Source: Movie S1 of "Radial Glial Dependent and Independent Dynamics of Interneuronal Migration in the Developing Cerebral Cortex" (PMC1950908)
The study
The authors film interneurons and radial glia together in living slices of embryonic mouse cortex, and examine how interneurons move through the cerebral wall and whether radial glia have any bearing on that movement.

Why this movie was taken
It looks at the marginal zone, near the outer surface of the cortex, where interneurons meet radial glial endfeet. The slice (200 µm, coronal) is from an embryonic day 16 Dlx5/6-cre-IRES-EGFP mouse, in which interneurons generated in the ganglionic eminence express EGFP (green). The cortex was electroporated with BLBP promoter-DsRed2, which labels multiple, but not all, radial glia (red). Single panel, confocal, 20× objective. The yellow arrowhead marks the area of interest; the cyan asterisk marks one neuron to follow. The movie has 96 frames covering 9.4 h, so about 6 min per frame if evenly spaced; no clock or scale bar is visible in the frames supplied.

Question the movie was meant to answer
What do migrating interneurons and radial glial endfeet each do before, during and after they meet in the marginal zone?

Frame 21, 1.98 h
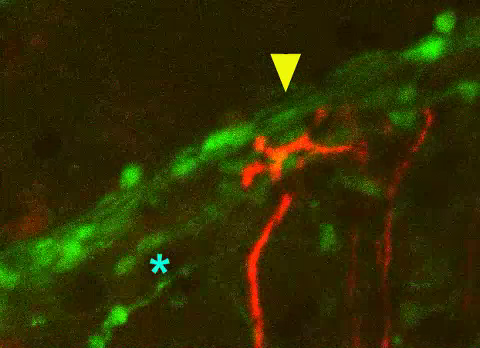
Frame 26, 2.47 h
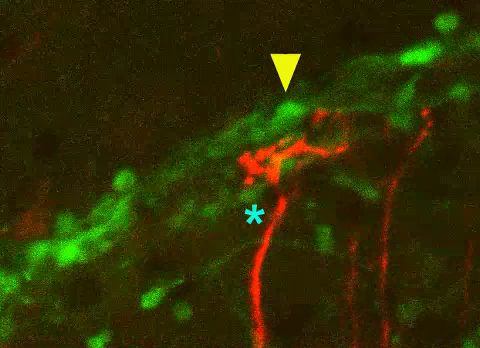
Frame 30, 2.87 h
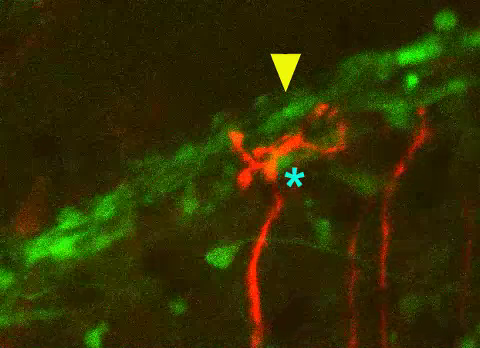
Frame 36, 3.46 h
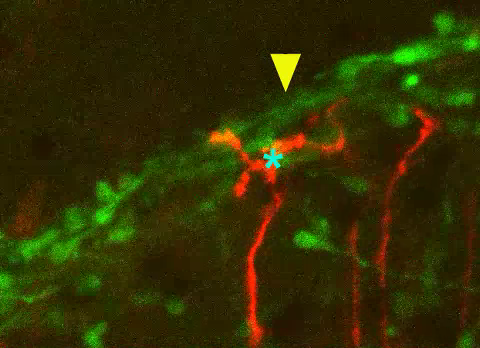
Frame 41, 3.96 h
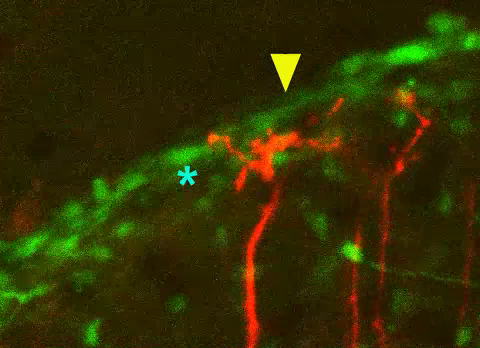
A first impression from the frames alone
The endfoot builds a new arm toward the pia and stays overlapped with an interneuron at its tip for several frames. A cluster of knobs resolves into a fork, and one bulb-tipped arm extends until its tip overlaps EGFP from about 3.07 h, remaining overlapped to about 3.8 h while the EGFP shifts around it. A growing process that stops and broadens where it meets a neuron looks like contact-seeking and holding rather than random protrusion. The remodelling itself began before the asterisked soma arrived, so the trigger is unknown; a chemical cue or another neuron is possible.

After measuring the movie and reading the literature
Glial branch reaches, overlaps a passing young neuron
In one event in one cell, a radial glial endfoot branch grew out and overlapped a migrating interneuron for about eleven frames, but its bulb was there beforehand and a sister branch away from neurons stopped at the same time and stayed about as still, so seeking or holding is not shown; the paper itself illustrates this very contact.

What speaks against the reading comes first. It rests on one event in one endfoot, the test that would show cause (interneuron-depleted slices) does not exist here, and the one control tip available stopped at the same time without a neuron.

Radial glia end beneath the pia in branched endfeet, through which interneurons migrate. The first reader saw one branch grow, stop and broaden on an interneuron, and read contact-seeking and holding.

Growth and overlap are seen. A knobby cluster becomes a fork; the upper, bulb-tipped arm advances about 33 px over frames 27-32, then stays within about 4 px to frame 41. EGFP at the tip, corrected for colour leak, rises from about 20 to 99 at frame 34 and returns to 20 at 42. The spot is greener than about 90% of the surrounding band at frames 32-37, so it is probably a cell rather than haze. The file is 48 frames shown twice, and the hour labels may be half the true time (inference).

Broadening is not shown: the bulb precedes overlap and red is near saturation. Holding is not shown: green slides across the still tip, and the tip remains, dimmer, when EGFP has gone. The sister arm of the same endfoot also extends, stops at frame 32, and stays about as still through frame 41 in EGFP-poor space: 5.3 x 5.5 px against about 4 x 4. A similar upper arm existed earlier, at frames 3-22.

Some measurements favour the reader. The upper arm slowed as EGFP rose; its bulb is larger during overlap than afterwards, and larger than its sister's; and the sister retracted a little after frame 41 while the upper tip largely stayed. Contact-dependent arrest therefore remains possible but unsupported. Membrane contact itself is unresolved, because the rotation and line scans have poor axial resolution.

The source paper already presents this contact. Its text describes interneurons 'contacted by probing radial glial endfeet branches', and Fig. S1 and Movie S1a show this very tip and neuron. Tip kinetics and a neuron-free comparison were not found in the passages read. Movie S2 is not a clean repeat. Later genetic work links endfoot branching to marginal-zone interneuron organisation; a 2010 paper on radial glial dynamics could not be opened.

Verdict: a probing contact already illustrated by the authors; seeking and holding are not supported.

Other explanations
1) Contact-triggered stopping or adhesion (about 18%). For: advance drops from 14 and 7 px per frame (30-32) to near zero as EGFP rises; bulb larger during overlap; the upper tip outlasts the sister's retraction. Against: bulb precedes contact, the neuron keeps moving, the tip stays when EGFP goes, and the sister stops at the same frame without a neuron.
2) Depth coincidence without contact (about 12%). For: z views are strongly elongated, and in Fig. S1 red weakens as green strengthens along z. Against: both are present in the crosshair plane and edge-on profiles overlap broadly in S1a. This shows proximity, not membrane contact.
3) Bleed-through, drift or replay as the cause of overlap: rejected.
4) Attraction before contact: untested; the arm grew into a band where about a third to a half of pixels exceed green 40.

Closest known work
PMC1950908 (opened): nearest; the same contact, shown and described as probing. Left over: tip kinetics and dwell, from one event.
PMC9974137 (opened at passages): Myh9/Myh10 control endfoot branching and adhesion and, non-cell autonomously, marginal-zone interneuron number and organisation; genetic, and in the passages read not a time-lapse of single tips.
PMC7822038 (opened at passages): review of the basal process as guide; no tip-dwell result there.
PMC9974232 (not opened; Primer).
PMC2976289 (Yokota 2010, Cdc42/Gsk3 and radial glial dynamics): not available, unread; possibly nearest for growth dynamics.

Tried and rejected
Second half as replicate: replay. Bleed-through and drift as cause of overlap: rejected. Broadening on contact: not shown; saturation limits it. First sister-tip measure (nearest skeleton end) was loose, so redone by centroid. Branch-end area or steadiness against green: no positive relation; ends are pseudoreplicated and some spurious. Chance-overlay test: the tip is greener than most of the band at 32-37, which weakens pure coincidence. S1a z-profiles cannot prove contact. S2 is not a clean repeat. Searches showed no title or opening on endfoot tip dwell.

